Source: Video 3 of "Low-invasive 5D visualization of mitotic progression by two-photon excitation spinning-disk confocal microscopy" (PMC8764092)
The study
The authors build a two-photon spinning-disk microscope that switches between two near-infrared lasers and splits the emitted light, giving four detection channels. They film dividing human and plant cultured cells in 3D over time and use linear unmixing to separate overlapping fluorophores.

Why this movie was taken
It is the four-colour test. A tobacco BY-2 cell stably expresses H2B-sGFP (chromosomes), mCitrine-β-tubulin (microtubules) and mCherry-CenH3 (centromeres), and is also stained with the lipophilic dye FM1-43 (membranes). No drug treatment is described. The single panel is a 3D rendering in a box outline, with a clock in minutes. Display colours are probably assigned after unmixing; the text available does not say which colour is which marker. Z-stacks are 25 µm thick with 0.5 µm steps, excited at 960 and 1040 nm, one volume every 60 s; the clock runs from 0 to 22 min. No scale bar is visible.

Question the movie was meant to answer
How do the four labelled components change in shape, position and intensity in 3D as the cell divides?

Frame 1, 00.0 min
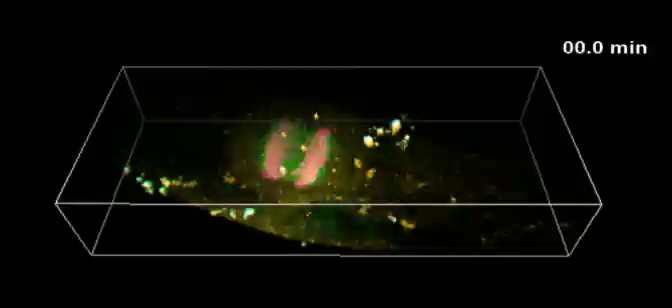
This tobacco BY-2 cell is in anaphase, with its sister chromatids already separated into two groups and cytokinesis still ahead. Four parts can be followed: H2B marks chromosomes, CenH3 the centromeres to which kinetochores attach, β-tubulin the microtubules, and FM1-43 the plasma membrane and the membranes internalised from it. Plant cells lack centrosomes, so in other work their spindles are organised around chromatin and broad poles. After anaphase, the microtubules between the daughter nuclei become a phragmoplast, which guides vesicles to a cell plate that grows outward to the parental wall. The movie tests whether all four parts can be followed together in 3D through this handover.

The chromatin, identified by its form, makes two compact, roughly parallel plates with a clear gap, and arms of both plates still trail toward the midzone, as expected when centromeres lead. Signal that is probably tubulin fills the gap and also lies behind the plates, consistent with interzonal microtubules plus remaining polar spindle fibres. The same assignment fits another BY-2 recording from this study, in which chromatin, spindle and phragmoplast have the same look. CenH3 cannot be picked out confidently from chromatin here. No cell plate is visible between the plates. The bright cytoplasmic bodies are probably FM1-43-labelled endomembranes: that other recording, which shows no membrane signal, has few such bodies. Several shine in more than one channel, so autofluorescent plastids are not excluded.

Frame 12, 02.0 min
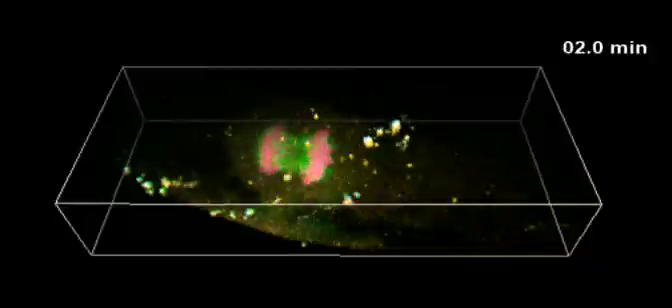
The cell is finishing anaphase and building up the microtubule array between its daughter chromosome sets. The two H2B-labelled plates move slightly further apart, mostly in the first minute, and the arms that trailed into the midzone are drawn in as each set becomes more compact. Over the same interval the probable tubulin signal between them grows brighter and denser, reaching the inner face of each plate, while only a thin rim remains on the poleward sides. This fits interzonal microtubules being stabilised and added to as an early phragmoplast forms; the slowing suggests that poleward movement is nearly over. No FM1-43 line marks a cell plate yet.

One bright body shifts from between the plates to the edge of the array, perhaps displaced by the crowding microtubules. Others appear in the peripheral cytoplasm and are gone a minute later, so organelle transport continues through mitosis. Their split channels probably reflect movement between exposures, not different markers.

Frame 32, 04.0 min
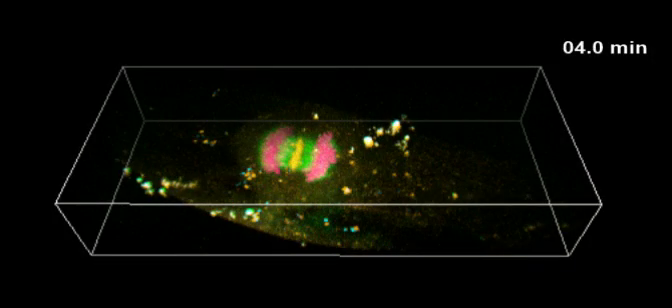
The cell has started cytokinesis: membrane is collecting at the phragmoplast midline to form a young cell plate. At 3 min a thin, patchy line, most likely FM1-43, appears midway between the chromosome sets; by 4 min it is brighter, thicker and nearly continuous. It forms across most of the array's width rather than spreading from one point, which suggests that vesicles arrive at many midline sites and then fuse. Because FM1-43 enters from the plasma membrane, some plate material is probably recycled by endocytosis, through the trans-Golgi network.

The probable tubulin signal now forms two bands flanking the plate, as expected of a bipolar phragmoplast. In other plant cells, the microtubule plus ends face the midline and kinesins carry vesicles there. The H2B-labelled sets barely separate further, so plate assembly begins as poleward movement ends. The plate is still confined between the daughter sets, far from the parental wall.

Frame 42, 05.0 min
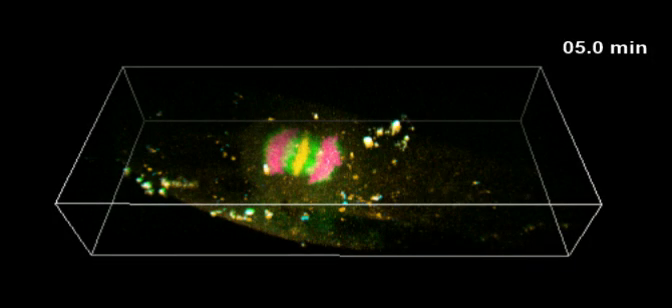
The young cell plate is consolidating and widening as the phragmoplast keeps delivering membrane to its midline. Within this minute the probable FM1-43 line becomes more even and thicker, and it lengthens by roughly a fifth, now reaching about the edges of the microtubule array. Vesicle fusion probably fills the remaining gaps while new vesicles add at the rim, though the movie does not resolve single vesicles.

The probable tubulin signal still flanks the whole plate, with no clearing at its centre. In other plant cells, microtubules later disassemble behind the advancing edge, turning the phragmoplast into a ring; this cell has not visibly reached that stage.

The H2B-labelled sets no longer separate and remain compact, supporting the view that anaphase movement is over. Chromosomes, microtubules and plate shift slightly together while a nearby cluster of bodies stays put, so the apparatus probably moves as one linked unit within the cytoplasm.

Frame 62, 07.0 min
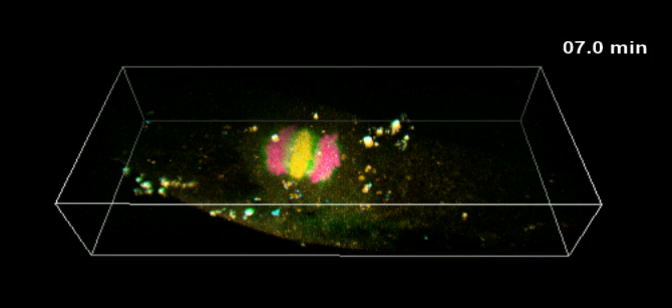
The phragmoplast keeps adding membrane at the margin of the cell plate, which grows outward at a steady pace. In two minutes the probable FM1-43 plate lengthens by a little under a third, growing at both ends until it is about as broad as the daughter chromosome sets; the gain per minute is about the same as in the minute before. It also looks wider, but a disc viewed obliquely would do so as it grows in depth, so the earlier "thickening" may partly be lateral expansion too.

The probable tubulin signal beside the plate shrinks to narrower bands, brightest near one edge. The shrinkage matches the widening of the plate in front of it, so the enlarging disc is probably hiding part of the array; a first loss of central microtubules cannot be excluded, but no clear ring is visible. In other plant cells, this turnover frees tubulin and redirects vesicles outward.

The H2B-labelled sets stay compact with unchanged spacing, so the plate expands without further chromosome separation. The plate remains well short of the parental wall.

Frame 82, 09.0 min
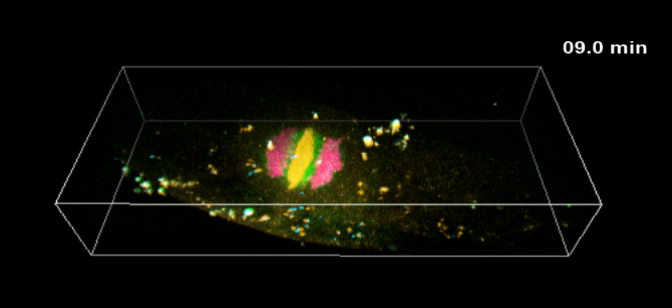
The phragmoplast keeps driving the cell plate outward, and the plate changes shape as it grows. The probable FM1-43 plate lengthens by about a quarter in two minutes, with both ends advancing, and now slightly outspans each daughter chromosome set, though the parental wall is still far off. Its width hardly changes, but its ends become tapered and its tilt increases. The widening seen before has therefore stopped while lengthening continues; a disc turning a little more edge-on would give this, as would slower growth in depth, so apparent thickness cannot be read simply as membrane build-up.

Probable tubulin still lines the plate, strongest beside one daughter set and toward one end, where it is brighter than two minutes ago. That clear band weakens the idea that central microtubules were already being lost at 7 min; no ring is visible.

The H2B-labelled sets stay compact at nearly constant spacing, while small bodies keep changing position in the peripheral cytoplasm, so organelle transport continues alongside plate growth.

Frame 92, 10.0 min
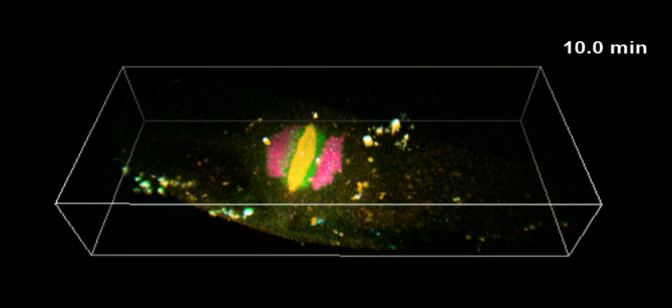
The phragmoplast is extending the cell plate at least as fast as before: the probable FM1-43 plate lengthens by about an eighth in this minute, with both ends advancing. Its ends also become blunter, particularly the one nearer the viewer, so new membrane is probably broadening the rim as well as lengthening it. Its width does not shrink, so there is no sign of steady flattening. The plate now projects beyond the daughter chromosome sets, still far from the parental wall.

Probable tubulin flanks the plate along most of its length, so vesicle tracks probably still serve its centre as well as its edge; no ring is resolved.

The H2B-labelled sets keep nearly the same spacing, but the better-seen set lengthens along the plate by nearly a tenth. This could be the first loosening of a telophase chromosome mass, or a small turn of the set toward the viewer. One bright body slips outward from beside a daughter set and many small peripheral bodies relocate, while the larger clusters barely move. Organelles are therefore unequally mobile, perhaps because only some are riding the cytoskeleton, probably actin; in other BY-2 cells, endosomes near the plate move along actin and slow when actin or myosin is inhibited (PMC2490694).

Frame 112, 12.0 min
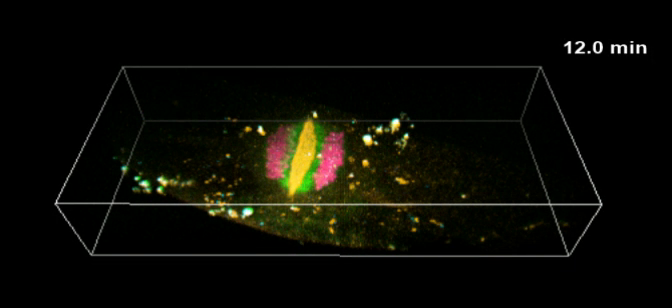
The phragmoplast appears to be shifting its microtubules toward the growing rim. Probable tubulin becomes brighter and broader around the plate end nearest the viewer, mostly in the second minute, flanking both faces just behind the tip, and a fainter band also follows the opposite end. This fits new microtubules being nucleated at the margin, which in other plant cells happens partly on existing microtubules (PMC4410512). Signal persists along the middle, so central clearing is not shown, and the plate hides some of the array.

The probable FM1-43 plate lengthens by roughly an eighth over the two minutes, slower than before, and its ends taper again. The bluntness noted at 10 min was therefore short-lived and is weak evidence for a broadening rim. The plate still has cytoplasm to cross before reaching the parental wall.

The outer faces of the H2B-labelled sets hardly move, but the better-seen set keeps lengthening along the plate, by about 5%. Gradual expansion of the chromosome mass is therefore more likely than at 10 min. A small bright body stays lodged between the plate and one set, while peripheral bodies keep relocating, suggesting that the array restricts organelle movement locally.

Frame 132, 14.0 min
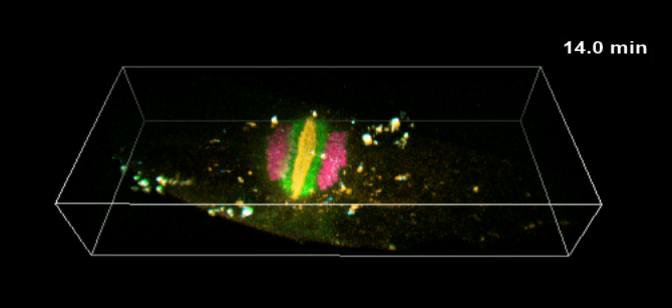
The phragmoplast is still carrying the cell plate outward, but its length grows more slowly: the probable FM1-43 plate gains only about 5% in two minutes, mostly in the first, and stays short of the parental wall. This need not mean that delivery is failing. In other BY-2 cells, plate diameter rises with the square root of time, because membrane is added at a nearly constant rate to an ever larger disc (PMC2490694), and this plate's projected length has followed about that curve since it appeared.

The plate also narrows, chiefly in the second minute, while probable tubulin shows more fully along both faces. The plate could be flattening, or the linked plate and array could be turning more edge-on, which would uncover microtubules previously hidden. Tubulin remains strongest near the closer rim, but the clear bands along the middle argue against central clearing so far.

The H2B-labelled sets sit a few percent further apart by their outer faces; the body lodged beside the plate shifts outward with the neighbouring set. By 14 min, small bodies have gathered between the nearer plate end and that set, while fewer occupy the cortex below, consistent with continuing organelle transport around the array.

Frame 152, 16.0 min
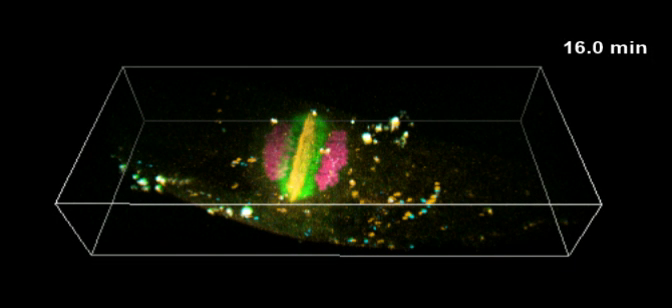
The phragmoplast is still extending the cell plate: the probable FM1-43 plate lengthens by roughly 5–10% over these two minutes, with both ends advancing but still short of the parental wall. Probable tubulin now wraps both ends more fully, supporting a shift of microtubules toward the rim. Bands persist along the middle, so central clearing is still not shown. The plate does not keep narrowing, which weakens the idea of steady flattening.

One H2B-labelled set moves slightly outward and looks rounder, while its sister stays nearly still. The widening array may be pushing it, or early nuclear reformation may be changing its outline. The small body lodged beside the plate moves out to the neighbouring set.

Beyond that set, many small bodies appear within a minute, some in a curved row with channels offset from one another. They are probably moving between exposures along a shared track, perhaps an actin-lined cytoplasmic strand, while the large clusters stay anchored.

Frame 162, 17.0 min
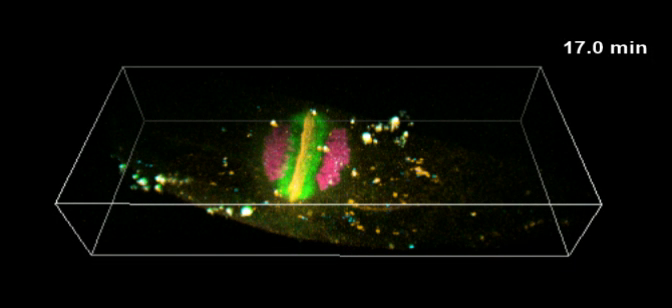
The phragmoplast is still adding a little to the cell plate: the probable FM1-43 plate gains only about 2–3% in length during this minute. That is close to what a disc enlarging by constant area would show at this size, so it is not clear evidence of a pause. The plate narrows, especially along its middle and farther end, while probable tubulin shows more broadly along both faces and around that end. Plate width has narrowed, widened and narrowed again, which fits a disc rocking toward edge-on at least as well as flattening by membrane removal. Tubulin still lines the middle, so there is no sign of central clearing.

The daughter set nearer the anchored organelle clusters shifts slightly outward, and both sets look a little broader, the other one partly because the array no longer covers its inner side. Displacement by the widening array and early nuclear expansion are both possible here.

Beyond the first set, the curved row of small bodies is gone and an elongated cluster lies deeper in the cytoplasm. A faint curved line also appears near the cortex; it may be a cytoplasmic strand or vacuolar membrane. Such rapid rearrangement supports active transport, probably along actin, but at one volume per minute individual bodies cannot be followed.

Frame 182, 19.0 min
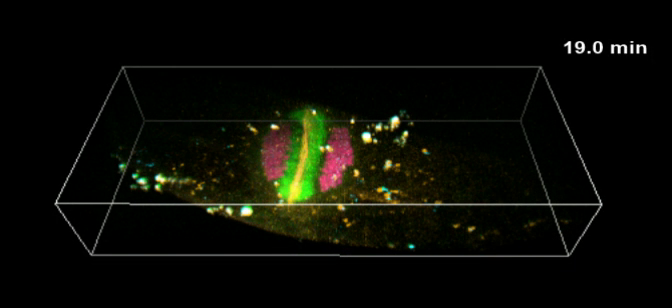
The rim of the phragmoplast moves ahead while the cell plate barely lengthens: over these two minutes the probable FM1-43 plate gains only a percent or two, now less than a disc adding constant area would show. At the farther end, probable tubulin spreads outward around the plate tip, flares sideways and comes close to the edge of the visible cytoplasm. The plate may therefore be running out of cytoplasm on that side, while at the nearer end it still has some to cross. Growth in depth, along the line of view, would be missed. The plate becomes thinner and slightly bowed, suggesting a still-flexible membrane sheet, although tilt or fading dye could also thin it.

The nearer end of the array also brightens, which strengthens the case for microtubules building up at the rim. Bands still line the middle, so central clearing is not shown; a ring seen nearly edge-on would also leave signal there.

The H2B-labelled set nearer the large organelle clusters moves further outward, and the small bodies on its inner face move with it. Both sets also enlarge by roughly a tenth in outline and the other looks rounder, which fits early nuclear reformation as well as displacement by the array. Peripheral bodies gather and scatter within a minute, so transport continues.

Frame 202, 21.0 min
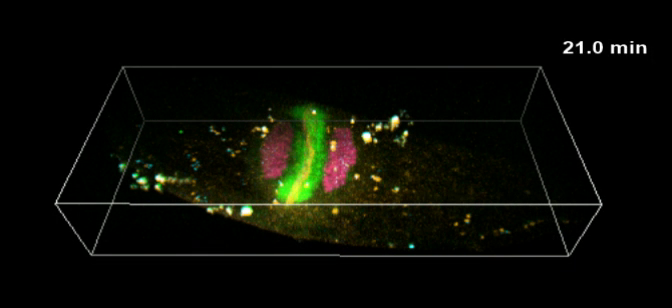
The phragmoplast is remodelling a cell plate that gains little visible length. At the farther end, probable tubulin advances a little further and now reaches the edge of the visible cytoplasm, so the rim has probably come up to the cell cortex there; contact with the wall itself is not resolved. The probable FM1-43 plate thins and dims through its middle and farther end but stays thick and bright at the nearer rim, beside the strongest probable tubulin. Uniform dye bleaching would not produce that contrast, so membrane may be thinning in the older plate while delivery continues at the rim, though depth, tilt and tubulin lying in front of the plate could contribute. Tubulin persists along the middle, so no cleared centre is shown.

The plate also bows more: its middle shifts toward the daughter set near the large organelle clusters while its ends barely move. That H2B-labelled set moves outward by a similar amount, and a slight gap opens between the array and the other set. Array and set probably shift together, which weakens the idea that a widening array pushes the set. The set left behind becomes broader and rounder, as expected if its nucleus is re-forming.

Small bodies between array and set regroup on its inner face, and others scatter beyond the opposite set, so transport continues.

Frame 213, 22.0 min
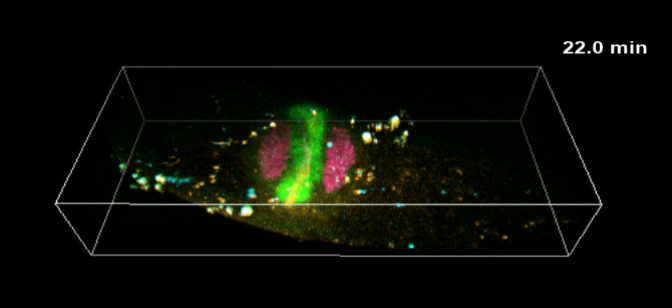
The phragmoplast now looks most open just inside its farther rim. There, a darker gap separates the sideways flare of probable tubulin from the bands flanking the plate; the gap was already forming and widens in this volume, while the nearer rim keeps a bright, rounded mass. This is the best hint so far of older microtubules being lost behind the advancing edge, as in the shift to a ring in other plant cells. Along the middle the signal drops only by about a tenth, no more than the dimming plate beneath it could explain. Signal there does not rule out a ring either, because a ring seen nearly edge-on projects its own near and far arcs across the centre.

The probable FM1-43 plate gains no visible length and dims sharply except near the nearer rim, supporting uneven membrane content, with delivery probably focused there; the change is large for a single volume, so it needs caution. The plate's middle shifts partway back and both H2B-labelled sets drift slightly the same way, so the bow is at least partly reversible and the apparatus moves as a linked unit. Both sets remain broad and rounded.

The small bodies on one set's inner face mostly leave, and many appear beyond its poleward side. The movie ends before the plate visibly joins the parental wall, so cytokinesis is unfinished.

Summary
A plant cell divides by building a new wall from inside. Interzonal microtubules between the daughter chromosome sets become a phragmoplast, which in other plant cells guides vesicles to its midline. This BY-2 cell starts in anaphase at 0 min, and its sets move apart and compact by about 2 min as probable tubulin fills the gap between them. Membrane, probably FM1-43-labelled, appears at the midline at 3 min and forms a nearly continuous cell plate by 4 min. The plate grows at both ends. Its projected length rises with roughly the square root of time until about 17 min, as reported for other BY-2 plates and as expected when membrane area is added at a constant rate (PMC2490694). It falls behind that curve from about 18 min, as the microtubules at its farther rim come up to the edge of the visible cytoplasm; the nearer end still has cytoplasm to cross. Probable tubulin flanks the plate and gathers at its ends from 12 min, and a gap opens just inside the farther rim by 19–22 min.

The H2B-labelled sets enlarge and round up: the better-seen one lengthens along the plate by about a third between 5 and 21 min, starting near 9–10 min, and the span between their outer faces grows by about 30%, mostly after 13 min. This fits early nuclear reformation with slow separation. Fusion with the parental wall is not seen.

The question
The movie answers this partly. Chromosomes, microtubules and membrane change clearly and in order: parallel chromatin plates (0 min), a young plate inside a bipolar array (5 min), a plate outspanning the chromosome sets (12 min), and rim-weighted microtubules beside a dimming plate with rounded chromosome sets (22 min). No colour key is given, so identities rest on form, supported by a three-colour BY-2 recording from the same study in which chromatin and tubulin look the same.

Centromeres are only hinted at. Pale specks within the sets keep their pattern from one volume to the next, so they are not random noise, and the other recording shows CenH3 as similar pale dots on the sets. They are probably CenH3 here, but are too blended with chromatin and passing bodies to count or track. Intensity changes are only qualitative, because bleaching and rendering are not controlled. The fixed oblique view without a scale bar also limits measurement of depth and true size; a microtubule ring seen nearly edge-on could go unrecognised.

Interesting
First, the daughter sets separate slowly long after anaphase, most clearly between 13 and 21 min, while enlarging. The other BY-2 recording also shows its sets drifting apart for several minutes after anaphase. Nuclear reformation makes the outlines larger; pushing by the array or cytoplasmic movement may add to it. I am fairly sure of the separation and enlargement, but not their causes. Tracking centroids in 3D with a nuclear-envelope marker, with and without late microtubule depolymerisation, would test this.

Second, the plate dims through its middle but stays bright at the nearer rim, beside the strongest tubulin (19–22 min). Delivery may be focused there while membrane is removed from older plate. Confidence is moderate to low, because microtubules in front could hide the plate and the last drop spans one volume. Unmixed single-channel slices, photobleaching recovery and endocytosis inhibition would help.

Third, the plate may reach the cortex on one side first. The farther rim stops near the edge of the visible cytoplasm while the nearer rim stays bright and short of its edge. Confidence is low to moderate, because the wall itself is not resolved. A wall stain and a longer recording would test it. The plate also bows toward one daughter set at 19–21 min and partly recovers at 22 min; it may be a flexible sheet linked to the nuclei, which faster imaging or laser cutting could test.

